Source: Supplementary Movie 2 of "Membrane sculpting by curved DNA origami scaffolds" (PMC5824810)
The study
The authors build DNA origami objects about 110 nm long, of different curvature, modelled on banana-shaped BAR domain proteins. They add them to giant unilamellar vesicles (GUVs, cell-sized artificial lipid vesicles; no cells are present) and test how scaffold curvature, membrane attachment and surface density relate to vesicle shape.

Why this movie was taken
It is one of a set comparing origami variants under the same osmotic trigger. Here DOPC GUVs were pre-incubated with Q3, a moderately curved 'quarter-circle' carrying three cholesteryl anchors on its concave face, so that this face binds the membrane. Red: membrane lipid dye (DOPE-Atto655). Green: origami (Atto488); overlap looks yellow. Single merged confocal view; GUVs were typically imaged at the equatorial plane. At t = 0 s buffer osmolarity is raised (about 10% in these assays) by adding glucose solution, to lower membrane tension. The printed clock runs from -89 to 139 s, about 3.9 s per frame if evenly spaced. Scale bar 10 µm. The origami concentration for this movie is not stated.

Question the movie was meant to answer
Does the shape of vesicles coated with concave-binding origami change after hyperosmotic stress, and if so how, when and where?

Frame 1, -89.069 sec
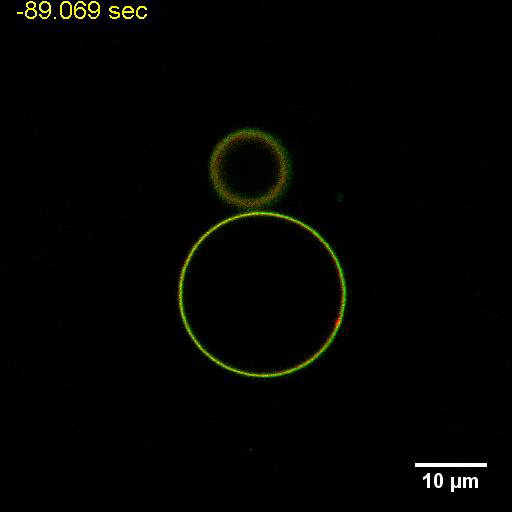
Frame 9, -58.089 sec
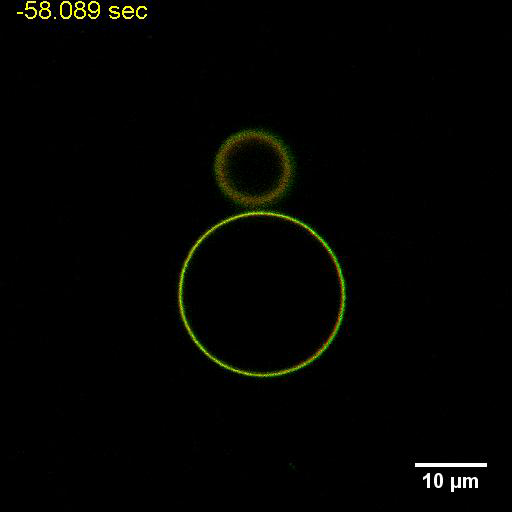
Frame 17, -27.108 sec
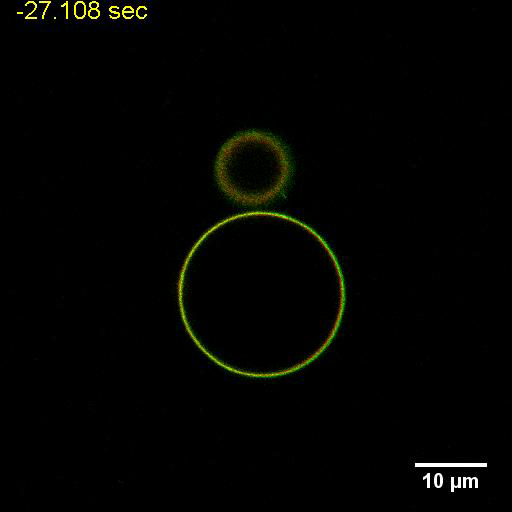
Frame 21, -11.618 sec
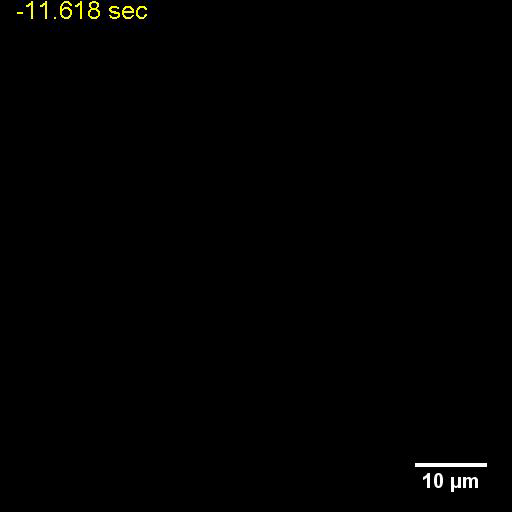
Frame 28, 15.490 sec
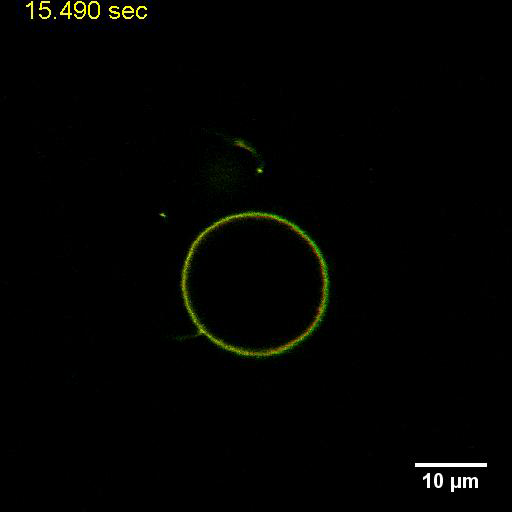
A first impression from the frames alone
A short Q3-carrying line or speck stands beside the neighbour before the osmotic trigger. Seen: Q3 specks come and go beside this flank at -38.7 and -31.0 s, and at -27.1 s the signal looks like a short faint line almost touching the contour. Fainter specks lie farther out on the same side in frames 1 and 4. After the trigger, the neighbour's first loop and many later roots are on this same side (frames 31, 33, 46, 48). Inference: the neighbour may already have carried a short tubule, or a Q3-rich site where tubules start, while the tense large vesicle had none. The shock would then lengthen existing protrusions instead of creating them. A drifting origami aggregate remains a good alternative, and the neighbour was cut away from its equator.

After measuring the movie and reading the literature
Origami specks beside a vesicle before the shock
In 3 firm frames over about 23 seconds before the shock, a faint green DNA-origami speck appears close to the smaller vesicle, but a similarly slow, lipid-poor speck wanders far from any vesicle in a control that makes no tubules, so this one movie cannot show that a membrane tubule was already there.

The tests that would settle this claim cannot be run here: z-stacks and raw channels of the neighbour, and pre-shock protrusion counts over many Q3 vesicles. What follows concerns one vesicle in one movie.

Two DOPC vesicles coated with the concave-binding origami Q3 touch. The reader noticed a green speck or short line beside the smaller one before the shock and asked whether it was already a tubule.

The speck is real. A compact green peak stands beyond the neighbour's lower-right contour in 3 of 20 pre-shock frames (14, 16, 20), with a weak trace in frame 15 and a short oblique line over the rim in frame 17. Halo in the same sector is nearly as bright as two of the three, so they rest on local shape. Other specks lie elsewhere in frames 1, 4, 16 and 20.

Membrane is neither shown nor excluded. Red does not exceed codec bleed, and colour lies at or just beyond the lipid-poor end of equally bright post-shock features. The frame 17 line looks attached, but it overlies a blurred rim whose apparent radius shrinks from about 35 to 29 px. No frame shows a filament joined to the contour.

Lingering for 23 s suggests a tether, but QR3, which makes no tubules, shows a lipid-poor speck in 8 of 11 frames over 19 s, well away from its vesicle, with apparent diffusion 0.13 µm²/s against 0.09-0.35 here. That track was picked by eye in a fixed window, so it shows only that slow origami specks occur without tubules. It does not reproduce proximity: 0 of 30 QR3 and 1 of 9 QI3 detections lay near a membrane, against 4 of 12 here, three of them probably one object. This goes against a freely drifting aggregate and fits a tethered or stuck object.

After the shock, green signal is more frequent on the neighbour's right (46-61% of 28 frames, against 7-50% elsewhere), which favours the reader's idea. But filaments from the large vesicle cross there, frames 21-27 are black, and the neighbour leaves focus and returns displaced. No speck was followed into a tubule.

The source paper reports tubules without shock in 22 of 121 Q3 vesicles (figures), so an existing tubule would be ordinary. Whether shock lengthens existing tubules is not discussed in what I read. Cholesterol origami is known to aggregate. I judge a slow aggregate most likely (60%), then a short tubule (22%) and a vesicle-bound cluster (15%); these weights are judgement, not measurement.

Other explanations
(1) Short pre-shock tubule of the neighbour crossing the focal plane, about 22%. FOR: same flank in 3 firm frames (plus weak 15 and 17); oblique line in f17; the paper reports tubules without shock in 22 of 121 Q3 GUVs; post-shock green 10-20 px beyond the rim is present on the right in 46-61% of 28 frames (-35 to 45°), against 7-50% in the other bins. AGAINST: 0 of 20 frames with a resolved filament joined to the contour; red at codec-bleed level; f17 lies over a defocused rim. The side count also includes filaments from the large vesicle, one left bin reaches 0.50, and the neighbour leaves focus and returns 15-20 px lower.
(2) Q3 aggregate stuck to the neighbour, a possible tubule seed, about 15%. FOR: stays near. AGAINST: distance from the centre varies (51-53 px in f14/16/20, about 42 px in f17). Needs z-stacks.
(3) Codec noise or other debris, about 3%. AGAINST: peaks of 19-38 over a zero background.

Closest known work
Nearest: PMC5824810 itself (opened): same origami and assay, tubules without shock in ~18% of GUVs; it does not follow protrusions through the shock. PMC8707602 (opened in passages): cholesterol-modified DNA origami aggregates; different origami. PMC6081385 (opened in passages): tubes appear and lengthen as single GUVs deflate; inward tubes, no origami. PMC8589976 (opened in passages): amphiphysin elongates pre-existing membrane templates; the nearest precedent for lengthening rather than creating, not on osmotically shocked GUVs. PMC12511405 (abstract only): DNA shells bud vesicles. Left as new: only the untested idea that the shock lengthens existing Q3 tubules; nothing new is shown.

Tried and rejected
Lipid colour: first version used the wrong columns and was discarded; corrected in a check, inconclusive at this brightness. Red-green misregistration 0.35 px, too small to hide lipid. Clustering near contours: about fourfold over area expectation, but the events are not independent. Speck side against later tubule side: right-hand excess, confounded by the large vesicle's filaments, defocus (f28-30) and displacement. A fast single free origami: rejected by inference, since it would cross many µm between frames. Frames 21-27 are black, so the start of tubulation is unrecorded.

